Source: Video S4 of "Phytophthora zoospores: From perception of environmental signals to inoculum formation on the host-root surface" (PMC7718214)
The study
A review of how soil, other microbes and host roots affect zoospores, the swimming two-flagellated single cells of Phytophthora, plant pathogens that infect roots.

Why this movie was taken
It accompanies the section on zoospores and other microorganisms of the root environment. It is unlabelled grey-scale light microscopy, with no fluorescent marker. Two views are side by side; the right one appears to be at lower magnification, and whether both show the same sample or moment is not stated. The printed clock runs from 0.0 to 9.7 s. The left scale bar is 200 µm; the right bar has no printed value. The Phytophthora species, the other organism and the treatment are not stated for this file, and no structure is labelled.

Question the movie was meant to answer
What physical interactions, if any, are seen between Phytophthora and another microorganism, and how do the objects in each view move or change over time?

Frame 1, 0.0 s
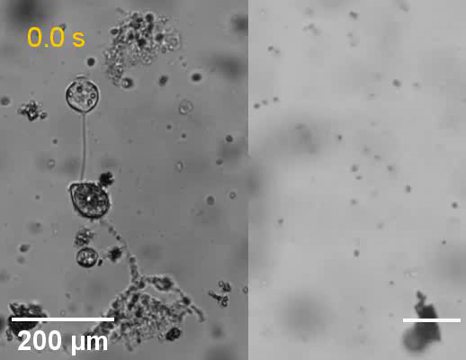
Phytophthora zoospores are wall-less cells, typically about 10 µm across, that swim with two unlike flagella, then shed them and encyst behind a new wall. In soil water they share space with bacteria and protists, and the movie asks whether another microbe makes physical contact with them.

The likeliest partner is the round cell of about 60 µm in the left view, which holds several vacuole-like inclusions and sits on a thin, smooth stalk roughly 130 µm long. It is far too large for a zoospore, and I read it as probably a stalked ciliate such as Vorticella. In such ciliates, a ring of oral cilia drives a feeding current and a calcium-triggered spasmoneme coils the stalk within milliseconds. The small cap opposite the stalk could be the oral rim, but no cilia are resolved. A sporangium on a hypha is the main alternative, and a stalk contraction would rule it out.

The stalk is now extended, ending at a granular, ovoid body that might be a sporangium or simply debris. Scattered bodies near 10 µm fit zoospores or cysts in size, but flagella are not visible. The right view holds similar specks around a dark fragment. One frame cannot show swimming, currents or capture.

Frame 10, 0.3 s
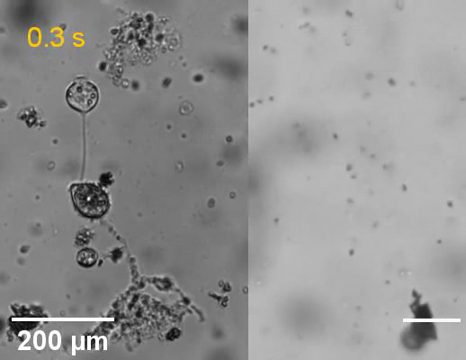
The stalked cell appears to be driving a current, which strengthens the ciliate reading and weakens the sporangium one. Its stalk stays extended and its body stays still, yet free bodies around its capped end move outward and back to either side. A dark body about 35 µm from the cap moves about 24 µm (roughly 80 µm/s). Others on the same side move about 15, 7 and 4 µm with increasing distance, while a clump on the opposite side slides stalkward.

This orderly fall-off suggests bodies carried passively by flow rather than zoospores each swimming on its own course. In Vorticella, beating oral cilia draw water toward the mouth and expel it sideways, and that is probably happening here, although cilia remain unresolved. Several nearby specks stay put, perhaps because they are settled on the glass. No body is captured.

In the right view, the specks shift together with the dark fragment, so this is common drift or stage motion, not evidence of swimming.

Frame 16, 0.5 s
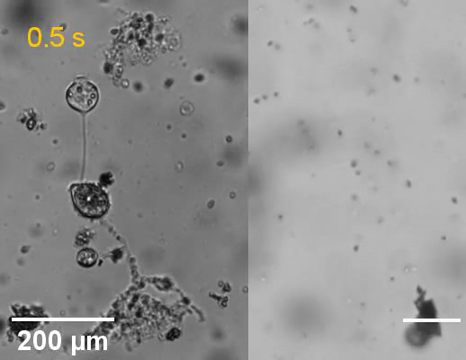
The stalked cell probably keeps pumping water: its stalk stays extended and its body stays in place, while the bodies off its capped end continue outward. The dark body nearest the cap advances about 10 µm (roughly 50 µm/s, down from about 80) to the edge of the granular aggregate. It may be slowing because the current weakens with distance, or because the aggregate is in its way. Bodies farther along move about 6, 4 and 2 µm, so the fall-off with distance persists. On the opposite side, the small clump shifts stalkward and changes its outline, as a loose, sheared clump would when it tumbles. A steady outflow on both sides fits feeding cilia better than independent zoospore swimming. No body enters the cell.

In the right view, the specks and dark fragment again jump together, and their successive steps change direction while large blurred shadows stay fixed. The whole sample is therefore being shaken rather than carried by a flow, and no speck shows its own swimming path.

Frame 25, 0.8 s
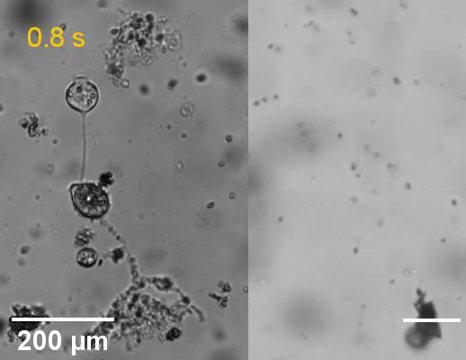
The stalked cell keeps driving a steady current. Its stalk stays extended and its body in place, while the bodies carried outward from its capped end move about 13, 7 and 4 µm with increasing distance (roughly 44, 24 and 12 µm/s). The middle body has held 23–26 µm/s since the start, so the pumping is not visibly faltering, although the nearest one varies between about 30 and 45 µm/s. The dark body nearest the cap slides onto the granular aggregate and loses its separate outline, so contact or simple overlap cannot be told apart. On the opposite side, the clump again shifts stalkward and turns.

Ahead of the cap, a faint, blurred body on the clump's side moves about 14 µm toward the cell, while bodies nearer the cap move away. That would fit the recirculating flow known from Vorticella (PMC6189993), but it rests on one body. No prey is seen being captured.

In the right view, specks and fragment keep shaking together, first one way and then back, which shows no independent swimming.

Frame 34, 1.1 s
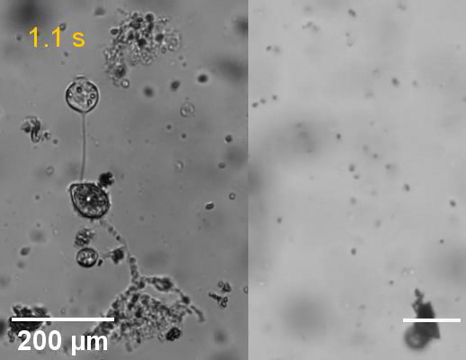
The stalked cell now shows both halves of a feeding current, which strengthens the stalked-ciliate reading. Ahead of its cap, two free bodies move roughly 15 µm toward the cell from different sides, and a third comes into view about 50 µm from the cap, perhaps from behind the clock label. The inflow suggested earlier thus no longer rests on one body.

The outflow continues: bodies to the side move about 10, 6 and 3 µm with increasing distance. The nearest slows from about 44 to 32 µm/s, probably because it is entering weaker flow. The opposite clump slides stalkward by about 9 µm while turning. Unresolved oral cilia probably drive this circulation, which in Vorticella brings food to the mouth.

The dark body keeps sliding across the granular aggregate without visibly deforming it, so overlap at different depths is possible. The stalk stays extended, and no capture is seen. In the right view, specks and fragment still shake almost as one, showing no independent swimming.

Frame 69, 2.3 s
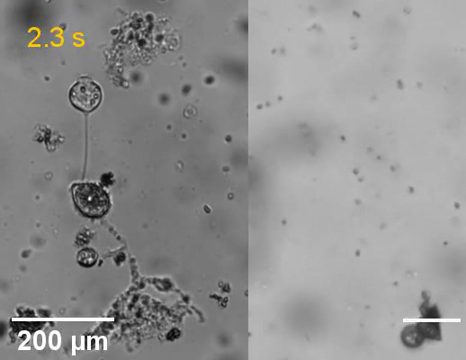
The stalked cell now carries single bodies through its whole feeding current, from inflow to outflow. A dark body drifts in from ahead of the cap at about 100 µm/s, speeds up to roughly 350 µm/s, passes some 20 µm from the rim at about 1.9 s, and is flung sideways onto the granular aggregate, slowing to under 100 µm/s. A smaller body turns outward on the clump's side in the same second. Speeding up toward the cap and slowing beyond it fits ciliary pumping better than swimming. The earlier dark body emerges blurred from the aggregate, so it likely passed at another depth without sticking.

The cell is tethered rather than rigid: its body sways about 6 µm toward the open side, while the ovoid body at the stalk's base moves about 1 µm. Bodies in the outflow travel about 33, 24 and 14 µm in 1.2 s. The clump tumbles about 30 µm, mostly toward the stalk, while bodies on the other side move away from it, so the current is lopsided. No capture is visible.

In the right view, specks still shake together, but a rounded body beside the fragment has come into focus and begins to slide out from beside it. It may be another attached protist, or the pair may be tumbling together.

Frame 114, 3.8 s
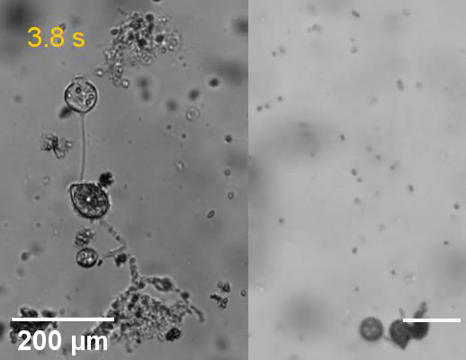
The stalked cell draws two bodies onto its capped end and releases both, so the feeding current has now produced close encounters without visible capture. A pale, rounded body of about 10 µm, zoospore- or cyst-sized, reaches the rim first, at about 2.9 s. It stays there for roughly 0.3–0.4 s, creeping across the cap at only 20–65 µm/s while the surrounding water runs several times faster, then lifts off toward the open side. Such a delay suggests that it is held or handled at the rim before being let go, though a slow patch of flow could also delay it.

A dark, elongated body follows about 0.2 s later. It comes straight in, speeding up from about 300 to nearly 600 µm/s, slows at the rim, then slides around the cell to the stalk side. Inflow at 0.1–1 mm/s is known from Vorticella (PMC6189993). The stalk stays extended despite these near-contacts.

In the right view, the rounded body moves out by about 1.7 of its own diameters, and a dense body with one pointed corner follows, joined to it by a thin link. The two are thus probably a stalked cell and its attachment. Specks nearest them move farther than distant ones, so water is being moved locally, but no cilia or contraction is visible.

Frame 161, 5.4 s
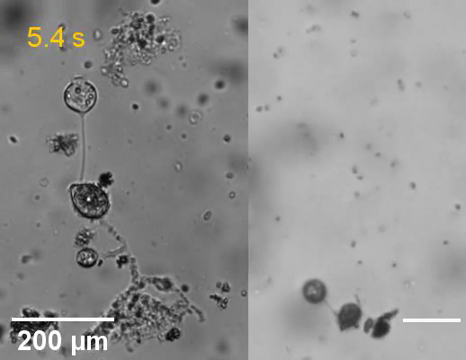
In the right view, a stalked cell now appears to be hauling its own attachment through the water. The leading round cell advances about three of its own diameters in 1.6 s, faster than before, with its thin stalk clear between it and the second dark body and with the fragment trailing. The lead moves furthest and the fragment least, so the chain spreads out, probably pulled taut or turning into the plane of view. Distant specks barely move, so bulk drift is excluded, while specks close to the chain shift by up to about half a cell diameter. I therefore favour a stalked ciliate pulling loose cargo over stalk re-extension alone: cilia pushing water stalkward would pull an unanchored cell forward. Cilia remain unseen.

The left stalked cell does not travel, so its base is better anchored. Its current now brings a body back: the pale body released from the rim rises along the aggregate's edge to a point ahead of the cap by 4.5 s, then is swept outward again within about 0.3 s. Such a loop fits a small eddy, unless a thread ties the body to the aggregate. The dark body ejected earlier slows to roughly 40 µm/s and overlaps the clump, another is carried outward on the open side, slowing from about 110 to 70 µm/s, and a third lies just ahead of the cap. Neither a contraction nor a capture is visible.

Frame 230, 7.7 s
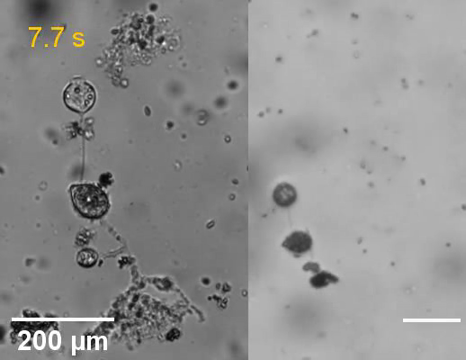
In the right view, the stalked cell keeps hauling its cargo, now in line behind it. It travels about four of its own diameters in 2.3 s, at its earlier pace. Such sustained travel argues against stalk re-extension and for continuous propulsion, probably by unresolved oral cilia. The cell bends its course, and the dark body and fragment follow, swinging into line as towed loads would. A thin link to the fragment is faintly visible. A speck well ahead is drawn more than one cell diameter toward the cell between about 6.8 and 7.3 s, faster as it nears, and then slides off along its flank. The travelling cell thus draws water in much as the anchored one does. No capture is seen.

In the left view, the anchored cell keeps taking bodies in and throwing them out. One sweeps in from ahead and is flung out on the clump's side at about 5.5 s, and a dark body on the open side is carried about 75 µm farther, slowing to roughly 30 µm/s. The body ejected earlier slides from beneath the clump down to the stalk near the ovoid body. The clump has reversed, moving toward the cell and across the stalk, which suggests a return eddy, though it may have snagged, since it lingers there. Neither stalk visibly contracts, and no zoospore can be identified.

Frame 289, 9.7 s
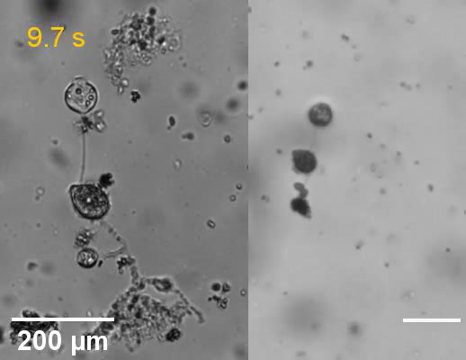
The anchored stalked cell ends the movie still pumping water, and another body traces the current from inflow to outflow. A dark body comes in from ahead of the cap, speeding up from about 90 to 310 µm/s, is flung past the cell's open-side shoulder at roughly 600 µm/s near 8.8 s, then slows to about 20 µm/s and tumbles. The burst exceeds the roughly 250 µm/s that Phytophthora zoospores reach briefly (PMC9068220), and its slowing away from the cap fits passive transport by unresolved oral cilia. Just before, a pale body at the aggregate's edge is drawn out ahead of the cap and swept back by about 8.5 s, again as if circling in a small eddy. The opposite clump turns and shifts about 20 µm toward the cell but stays at the stalk, held by an eddy or snagged.

The towing cell covers about 3.6 of its own diameters in 2 s, much as before, and curves toward its open-field side with the dark body and fragment following. Specks ahead move up to about two-thirds of a cell diameter toward it, while specks beside it move outward and those behind follow the cargo. This is the in-and-sideways flow seen around the anchored cell.

Neither stalk visibly contracts. The movie shows flow and close encounters, but no resolved capture or identifiable zoospore.

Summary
The system is probably a stalked ciliate, such as *Vorticella*, feeding and generating force in water. The anchored cell keeps its stalk extended throughout. Outward flow shows by 0.3 s and inflow from ahead of the cap by 0.8–1.1 s. From 1.2 to 2.3 s one body makes the whole passage, speeding up toward the cap and slowing beyond it. At 2.9–3.3 s a pale body lingers at the rim and is released, while a dark one arrives at nearly 600 µm/s and slides around the cell. Another is flung sideways at 8.8 s. Unresolved oral cilia probably drive this. A pale body twice loops out ahead of the cap and back, and a loose clump goes stalkward until about 5 s, then toward the stalk and the cell, so part of the water recirculates.

In the other view, the cell and fragment at first only shake with the sample. A rounded cell slides out from beside the fragment from about 2 s, at first by about 1 of its own diameters per second. From 3.8 to 9.7 s it holds about 1.8 diameters per second, with a second body and the fragment behind it. This fits pulling better than a millisecond stalk contraction. Specks ahead of it move in and specks beside it move out. The same thrust thus probably pumps water when the cell is anchored and moves the cell when it is not.

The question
Partly answered. One microbe, probably a stalked ciliate, holds an ovoid body by its stalk: the link lasts throughout the anchored view and is visible in the towing view from about 3.5 s. Linked motion to 9.7 s supports real attachment there. Flow around the anchored cell moves zoospore-sized bodies from 0.3 s onward, with the closest encounters at 2.9–3.3 and 8.8 s.

A later study mixed *P. parasitica* zoospores with *Vorticella microstoma*, whose stalked cells stirred vortex flows around them (PMC10692603). This makes *Vorticella* plausible but does not identify these cells. Whether the partner is *Phytophthora* remains open. The ovoid body might be a sporangium, and the small bodies zoospores or cysts, but no flagella, zoospore release or independent swimming identifies them. No capture, stalk contraction or damage is visible. The movie shows attachment, flow and transport, but not predation.

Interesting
1. In both views the stalk holds a similar dense body with one pointed corner. In the anchored view a beaded filament leads away from it, as a hypha might. If it is a papillate sporangium, ciliates might settle on *Phytophthora* and disperse it. By the printed scale bar it is about 70–80 µm across, well above the 20–25 µm reported for *P. parasitica* sporangia (PMC5395580). The ciliate, near 60 µm, is also larger than the usual 30–40 µm (PMC6189993), so the scale needs checking. Attachment is fairly certain and identity is not; the views could even share a specimen. Test with labelled *Phytophthora*, settlement-choice assays and release of zoospores from towed bodies.

2. The pale body's pause at the rim could be handling and rejection of something too large to swallow, and its later loops could offer the same particle to the cell again. The pause and loops are clear; their meaning is a guess, and a thread to the aggregate could also hold a body nearby. Eddies form when *Vorticella* feeds between close surfaces (PMC6189993), so the slide may shape them. Test with beads and with live and killed zoospores of graded size, varying the gap between the glasses.

3. A still, round cell of about 40 µm near the anchor borders a thin filament, clearer from 2.3 s as a small clump shifts away. It could be a chlamydospore with a hypha or another ciliate with its stalk. Confidence is low. Test with cell-wall staining, calcium-triggered contraction and hours-long imaging.

